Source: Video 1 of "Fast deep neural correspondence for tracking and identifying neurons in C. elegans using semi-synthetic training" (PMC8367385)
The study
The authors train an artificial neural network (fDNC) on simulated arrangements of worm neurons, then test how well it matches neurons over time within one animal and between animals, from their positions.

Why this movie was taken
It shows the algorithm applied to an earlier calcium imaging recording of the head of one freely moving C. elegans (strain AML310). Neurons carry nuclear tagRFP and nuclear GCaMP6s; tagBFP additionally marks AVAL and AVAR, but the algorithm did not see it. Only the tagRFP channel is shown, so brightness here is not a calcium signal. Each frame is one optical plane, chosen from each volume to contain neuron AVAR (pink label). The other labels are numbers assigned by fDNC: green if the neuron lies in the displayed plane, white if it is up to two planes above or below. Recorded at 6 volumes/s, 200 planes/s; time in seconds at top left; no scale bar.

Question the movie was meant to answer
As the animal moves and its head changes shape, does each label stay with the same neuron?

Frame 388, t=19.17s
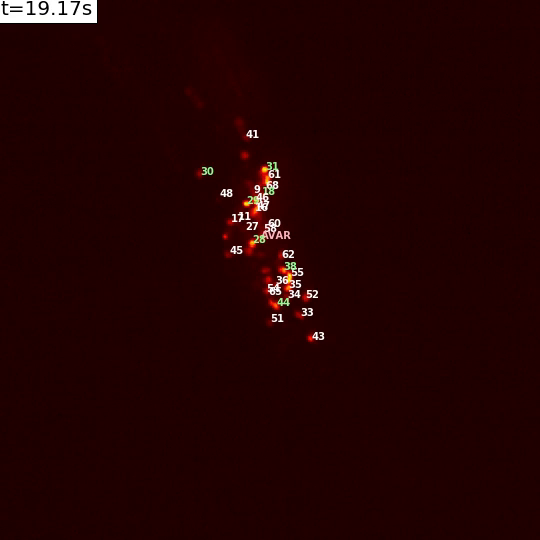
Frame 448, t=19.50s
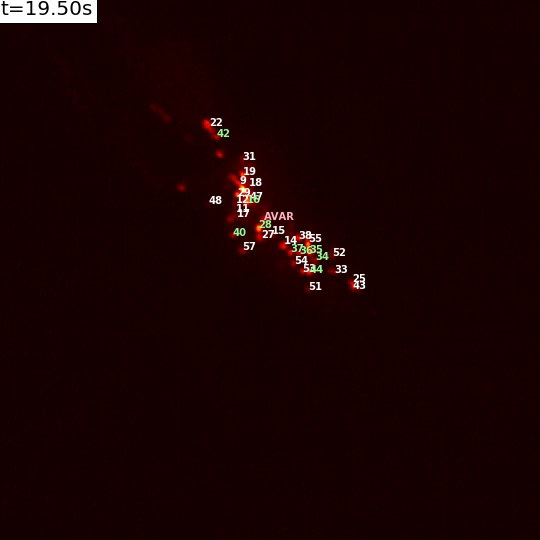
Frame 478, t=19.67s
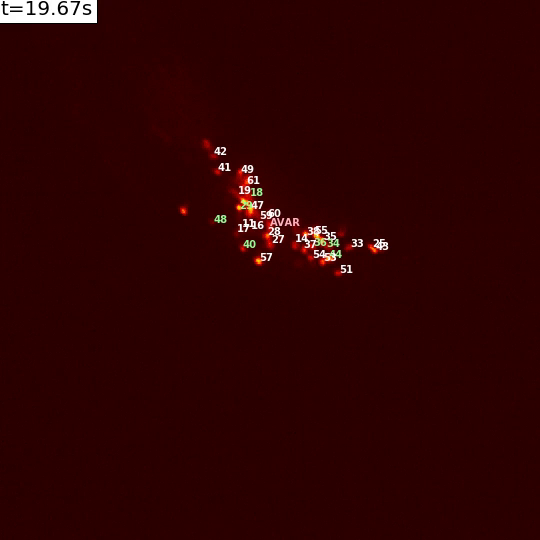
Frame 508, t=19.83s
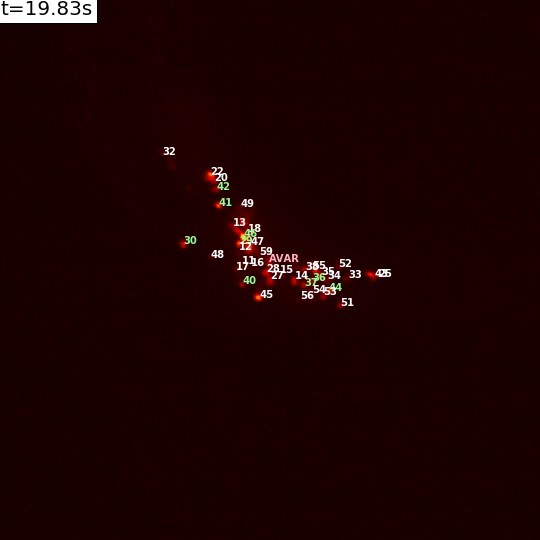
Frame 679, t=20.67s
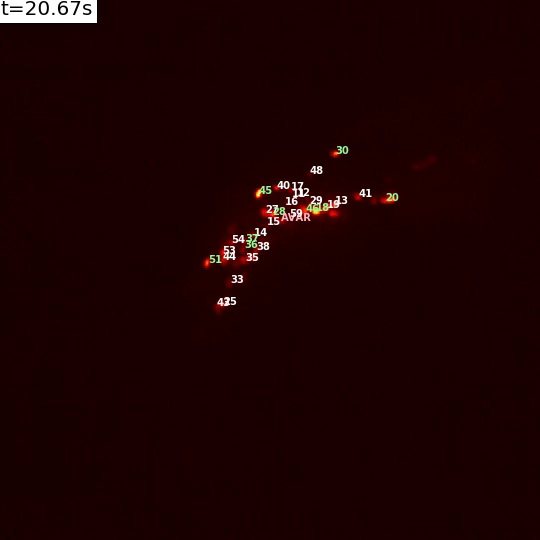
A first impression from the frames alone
Label 41 tends to keep its distance from AVAR while its neuron is pulled inward. Seen in frames: at 19.17, 20.00, 20.33, 22.83, 23.17 and probably 23.50 s, label 41 lies one nucleus too far out, always in the same direction and always with the head bending or bent away from neuron 30's side. By eye, the real nucleus is then about 15-20% closer to AVAR than at 18.5 or 21.5 s, while the misplaced label lies near its former distance. Inference: this is a posture-driven register error. Inner-side tissue shortens, and the neighbour moves into the place a position-only matcher expects for 41. It is not strict, because 41 is correct at 19.83, 20.67 and 24.83 s although its nucleus is also close to AVAR. Such errors would be correlated with behaviour and could mix posture-locked signals into a calcium trace.

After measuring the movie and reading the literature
Neuron label jumps one cell when tissue shortens
In 7 of the 39 imaging volumes that show it, the tracking label for one worm neuron sits on the next cell outward, and all 7 fall among the 18 volumes in which that part of the head looks shortened, although the label was right in the other 11 of those.

Untested first: the movie does not show which nuclei the software detected, fDNC could not be rerun, and only the red channel is shown. The cause of the error and any effect on calcium signals therefore remain open.

A freely crawling worm bends its head, and a position-only algorithm must name each nucleus again in every volume. Label 41 normally marks one isolated nucleus in a sparse row at the posterior end of the displayed head.

The movie holds 43 distinct volumes. Label 41 is displayed in 39. It is on its usual nucleus in 32 and on the next nucleus outward in 7; a jump is 13-17 px against at most 2.2 px of error. All six volumes named by the first reader are real, and there is a seventh at 24.50 s. Every jump is outward. Marks were made by hand, but automatic peaks agree with them.

In slips the true nucleus is about 80 px from AVAR, against 92 when correct, while the label stays at 95 against 91. Distances to the nose and to nucleus 30 do not shorten. Slips occur in 7 of 18 volumes below 90 px and 0 of 21 above. That cut is post hoc; the contrast holds at 80 and 85 px but not at 95.

Several results count against a simple mechanical reading. The volumes form two episodes; shifting the series in time gives p=0.07 for distance and 0.14 for bend. Taken alone, the first episode gives p=0.08. Two slips are not strongly bent. Eleven shortened volumes are labelled correctly, some directly beside a slip and just as short. Simple rotation predicts slips in both groups of shortened volumes, and an affine fit predicts almost none. Shortening may permit the error; it does not decide it.

A missed detection is at least as plausible a trigger. In all 7 slips the true nucleus is visible without a label, and nucleus 30, on the other side, lacks its label in 9 of 11 slip-or-absent volumes against 4 of 32 correct ones. The nucleus is not significantly dimmer then, which argues mildly against dropout.

The paper reports 79.1% tracking accuracy and plots mislabels for a different recording; this recording has no ground truth. The nearest published result, CeNDeR, links its worst volumes to rapid, deep head bends that bring neurons near other sets. What is left is one counted, one-directional instance for a single label in one animal.

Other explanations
1. Segmentation dropout, neighbour inherits the label (about 45%, possibly together with shortening). For: N41 is visible but unlabelled in 7/7 slips and 3/4 absent volumes; in vol 15 label 42 is on N42 yet N41 has none, as expected if it was not detected; N30, on the other side and not pulled inward, is unlabelled in 9/11 slip-or-absent volumes vs 4/32 correct (p=6e-5, autocorrelated). Against: N41 is not significantly dimmer in the displayed plane in those volumes (p=0.21), and is a clear automatic peak. Also, about 131 segmented neurons exceed about 115 tracks, so some detected nuclei must stay unmatched. Detected points are not shown.
2. Broader failure of the posterior head in two episodes (motion, roll, depth), shortening a bystander (about 20%). For: N30 loss, clustering, weak circular-shift p, equally short correct neighbours. Against: 7/7 in one direction, conserved distance. Roll and depth cannot be measured from one plane.
3. Unstructured errors expected at about 79% accuracy (5%). For: other labels err elsewhere (13 on N41 in vol 23; 42 far inward in vol 30), so outward is not a rule for all labels. Against: 7/18 vs 0/21.
4. Display artefact (<3%): text error <=2.2 px against a 13-17 px jump; held frames were collapsed to volumes.

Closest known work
NEAREST: PMC9584436 (CeNDeR; opened by keyword). Accuracy fell below 60% in a few volumes that appeared to be rapid, deep head bends, where deformation brought neurons much closer to other sets and defeated relative-position identification. Same general mechanism. Different: another method; no single-neuron, one-direction or conserved-distance account in the passages read. It also reports fDNC at 41.5% on its own animals.
PMC5436637 (NeRVE; opened by keyword): bending alters constellations; neuron 111 misplaced in a single volume; missed segmentation leads to missing or misidentified neurons.
PMC8009680 (3DeeCellTracker; opened by keyword): nearest-cell assignment fails once movement reaches half the neighbour spacing.
PMC8439659 (opened by keyword): compression in head bends as an intensity artefact; paralytic head contraction confused tracking.
PMC11142724 (opened by keyword): detection errors propagate into linking.
PMC12912725 (opened by keyword): a network for arbitrary image pairs, with more dissimilar bends, performs far worse.
LEFT AS NEW: only the counted instance, 7/39 volumes for one fDNC label, all outward.

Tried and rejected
Bend as sole trigger: circular-shift p=0.14, two slips not strongly bent. Shortening as sufficient cause: 11 shortened volumes are correct, including neighbours as short as the slips. Affine placement: predicts almost no slips. Dimming of N41: not significant. Whole-head scaling: nose and N30 distances unchanged. A census of all labels: glyph matching failed for 31, 42 and 50 where text overlaps, so a row-wide slip is not claimed. fDNC rerun: not possible here.

